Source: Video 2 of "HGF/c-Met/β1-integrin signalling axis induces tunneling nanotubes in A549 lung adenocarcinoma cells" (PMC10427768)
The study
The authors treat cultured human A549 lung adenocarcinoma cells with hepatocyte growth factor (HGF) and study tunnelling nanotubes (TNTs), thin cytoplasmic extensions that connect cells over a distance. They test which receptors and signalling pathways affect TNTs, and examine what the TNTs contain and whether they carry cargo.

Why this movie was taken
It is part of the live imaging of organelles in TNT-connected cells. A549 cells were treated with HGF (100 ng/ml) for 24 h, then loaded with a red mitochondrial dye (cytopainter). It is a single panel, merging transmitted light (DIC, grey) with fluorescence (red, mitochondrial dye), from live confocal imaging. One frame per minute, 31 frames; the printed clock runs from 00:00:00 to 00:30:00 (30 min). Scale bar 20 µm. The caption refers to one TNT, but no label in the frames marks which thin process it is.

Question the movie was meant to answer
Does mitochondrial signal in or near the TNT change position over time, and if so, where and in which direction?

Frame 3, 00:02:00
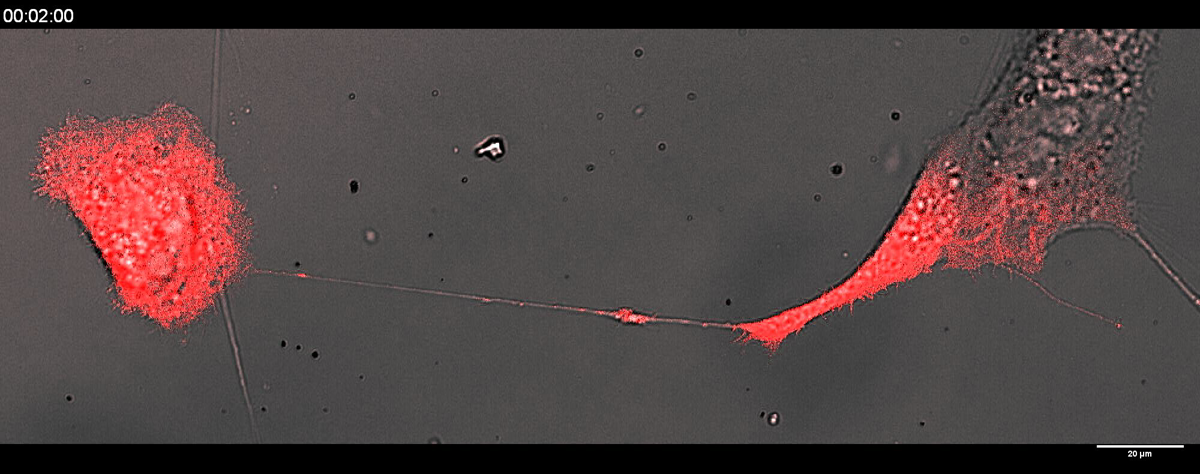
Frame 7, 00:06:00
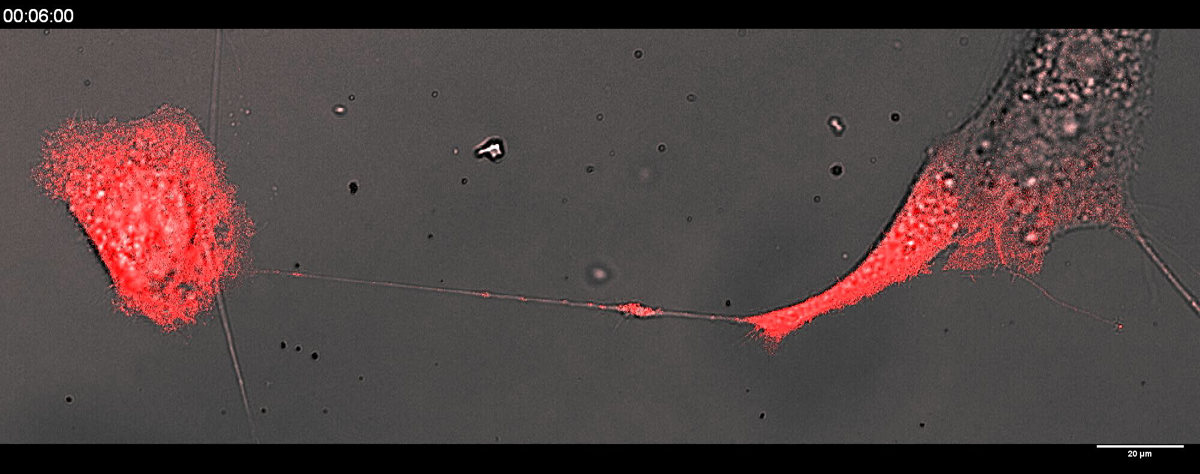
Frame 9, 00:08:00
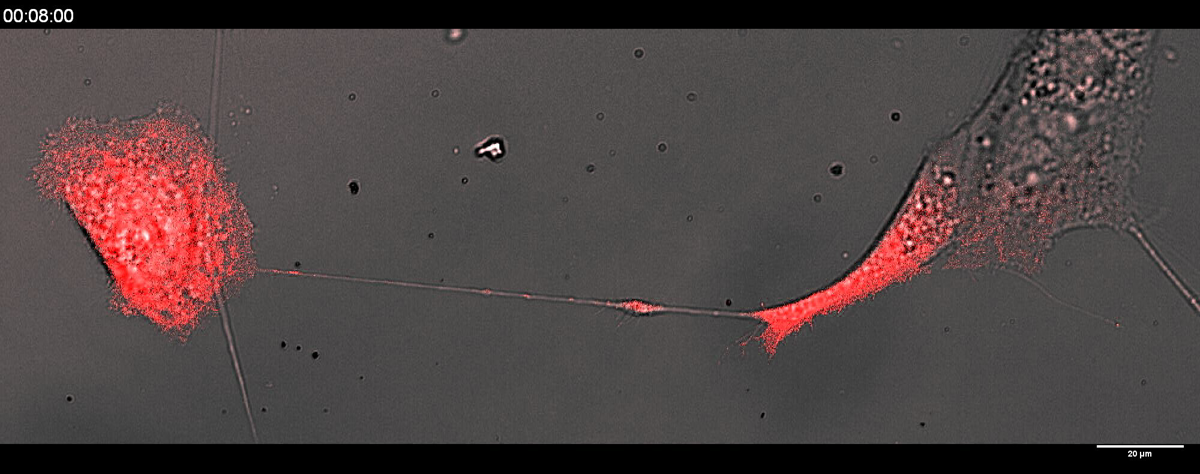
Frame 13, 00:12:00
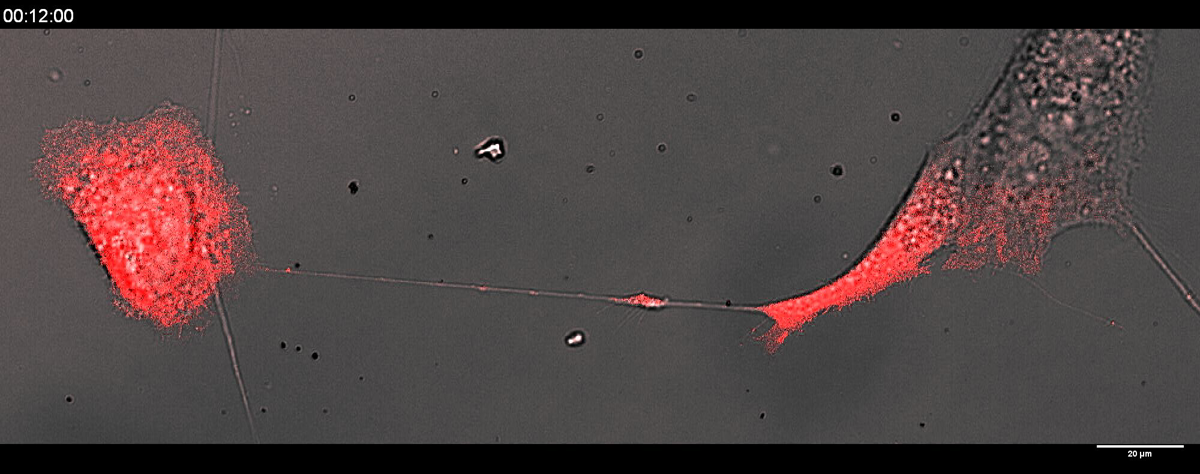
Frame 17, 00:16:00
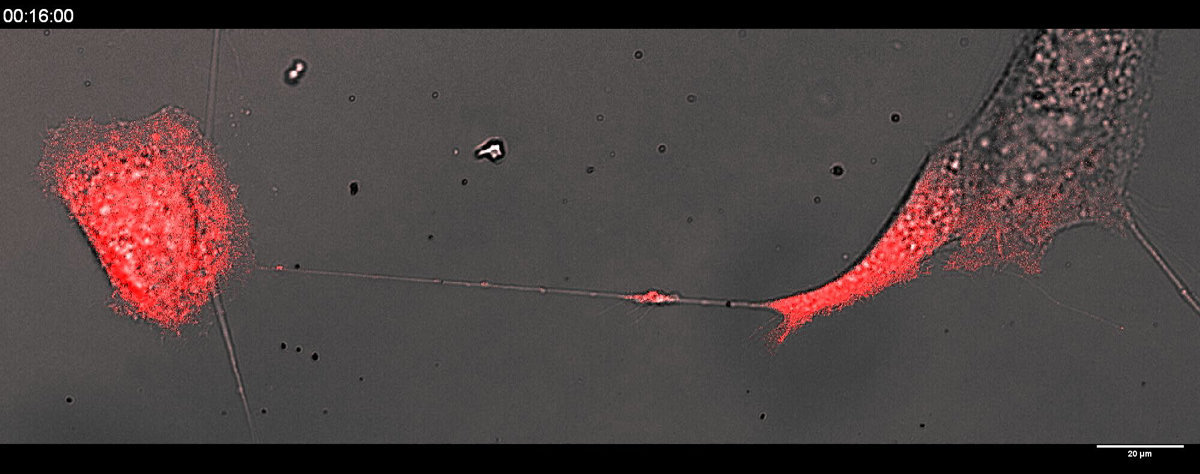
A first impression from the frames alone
Dye-bearing spots in one TNT diverge toward both cells from a nearly still mid-tube point. Seen in frames: the bead near the solitary cell creeps to that cell's margin, about 12 µm in all by the notes' measurements. The swelling and the specks behind it creep toward the mass, and the middle bead hardly moves until about 00:17. Established: motors usually give runs and pauses, and a tube pulled from one end carries everything one way. Inference: both cells may reel in tube membrane or cortex while the middle stretches or is resupplied. Two tubes, each anchored in its own cell and overlapping or meeting near the middle bead, could also produce two opposite retrograde flows. Uniform stretching is a weak fit, because specks gain on the swelling and the far bead moves right up to a still margin.

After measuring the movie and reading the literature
Cell-linking thread moves outward from its middle
Along one thin bridge joining two lung cancer cells, all four tracked bumps left of a nearly still middle point drifted toward the left cell and all five on the right drifted toward the right cell over about half an hour, although the authors describe one-way transfer.

First, the limits: this is one tube in one recording, the only other adequately sampled independent movie (V1) shows one-way motion, and the experiments that would give the cause (bleached membrane or actin marks, inhibitors, two-colour cells) are not in the data.

A tunnelling nanotube is usually described as a pipe carrying cargo from one cell to another, and the source paper captions this movie as one-way mitochondrial transfer; its Fig 3B arrow follows one bead near the solitary cell. With the tube straightened and drift removed, dust stays vertical in the kymograph while tube features slope. Four of four tracked features left of the middle bead move toward the solitary cell at 0.14-0.40 µm/min. Five of five to its right move toward the cell mass at 0.41-0.73 µm/min. The middle bead moves 0.5 µm in 27 minutes. The spots are visible in transmitted light too, so they are thickenings as well as dye; whether they are mitochondria is not established. V3 is the same recording, not a repeat.

Pulling from the retracting right arm alone cannot explain leftward motion. The left bead travels 11.6 µm while its cell margin recedes 2-4 µm; specks on the right outrun the swelling. The segment right of the middle bead lengthens from 8.3 to 19.8 µm, yet its signal relative to its neighbours falls only to 0.85-0.95, where the same measure on a simulated volume-conserving stretch gives 0.54-0.59. So either material enters there or the spots slide along the tube; this test cannot tell which.

Some measurements go against a special turning point. Speed against position is fairly linear (r2 0.83; two plateaus fit only slightly better), as in a tube pulled at both ends. In fixed windows the middle lost contrast while the left gained, which focus could also cause. The width step near x 440-460 is weak, and control threads were uninformative.

My best reading (about 45%) is that each cell draws in its own end of the bridge while the middle is partly refilled; two joined or overlapping protrusions are one form of this. Motor-driven cargo going both ways (25%) remains open, though no reversal or passing is seen at one-minute sampling. The paper counts bidirectional vesicle transfer in about a third of tubes, but not this. The nearest paper opened shows apparent single nanotubes as bundles of opposite origin in static cryo-EM. What is left as new is the live separation of the two directions around a nearly still, lengthening middle.

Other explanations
1. Two protrusions, one rooted in each cell, overlapping or joined near x 450-490 (a subset of the best explanation; about 20% on its own). For: the middle bead comes apart; effective width about 1.85 px left of x 440 against 2.1-2.4 px right. Against: no two tubes resolved, no crossing tracks, and the width step could be focus or shading.
2. Stretching of one tube being pulled at both ends, with little refilling (20%). For: arm retraction, lengthening gaps, speed against position r2 0.83. Against: thinning far less than conserved volume predicts; F, G, H outrun the swelling and arm. Stretch from the right end alone would not give leftward motion.
3. Motor-driven cargo both ways (25%). For: bidirectional TNT cargo is known and counted in this paper. It also explains the lack of thinning without adding material. Against: no reversal, no passing, no run-and-pause; limited by one-minute sampling.
4. Tube undulation or pearling carried outward (8%). Fits spots without cargo; does not set direction.
5. Drift, focus or display artefact (2%). Against: dust fixed, opposite signs in the same frames.

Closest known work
Nearest, opened: PMC6341166, cryo-EM of neuronal TNTs as bundles of thinner tubes with tips of opposite origin, extending from or retracting to opposite cells; authors speculate this explains bidirectional transport in an apparent single TNT. Same: opposite motion in one apparent tube, two-sided origin. Differs: static, and no outward motion from a still mid-point. What is left as new: the live, side-by-side separation of directions with a lengthening middle.
PMC13105407 (opened; review): lateral fusion of juxtaposed tubes and NMII-driven actin retrograde flow at the shaft base; no diverging motion in the passages read.
PMC13247071 (opened): TNT height change and snapping as cells move; no divergence in the passages read.
PMC10427768 (source, opened): bidirectional vesicle transfer counted; this tube called unidirectional.
PMC10195781 and PMC6334941 (not opened; title/abstract only): bidirectional mitochondria transfer; theory of solid bodies in tethers.

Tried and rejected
First kymograph followed background, redone. Automatic trace of bead A ran away, replaced by guided tracking. Neighbouring threads as controls gave no usable answer: possible inward texture on the lower one with a tracking artefact, too little texture on the others. The claim that speed is clearly non-linear in position was weakened: r2 0.83 over seven tracks. The claim of no thinning at all was narrowed to much less than conserved volume. Red-intensity arguments avoided because of saturation and fading. Nine literature searches returned no diverging TNT kymograph; the search covers only open papers by title and abstract.

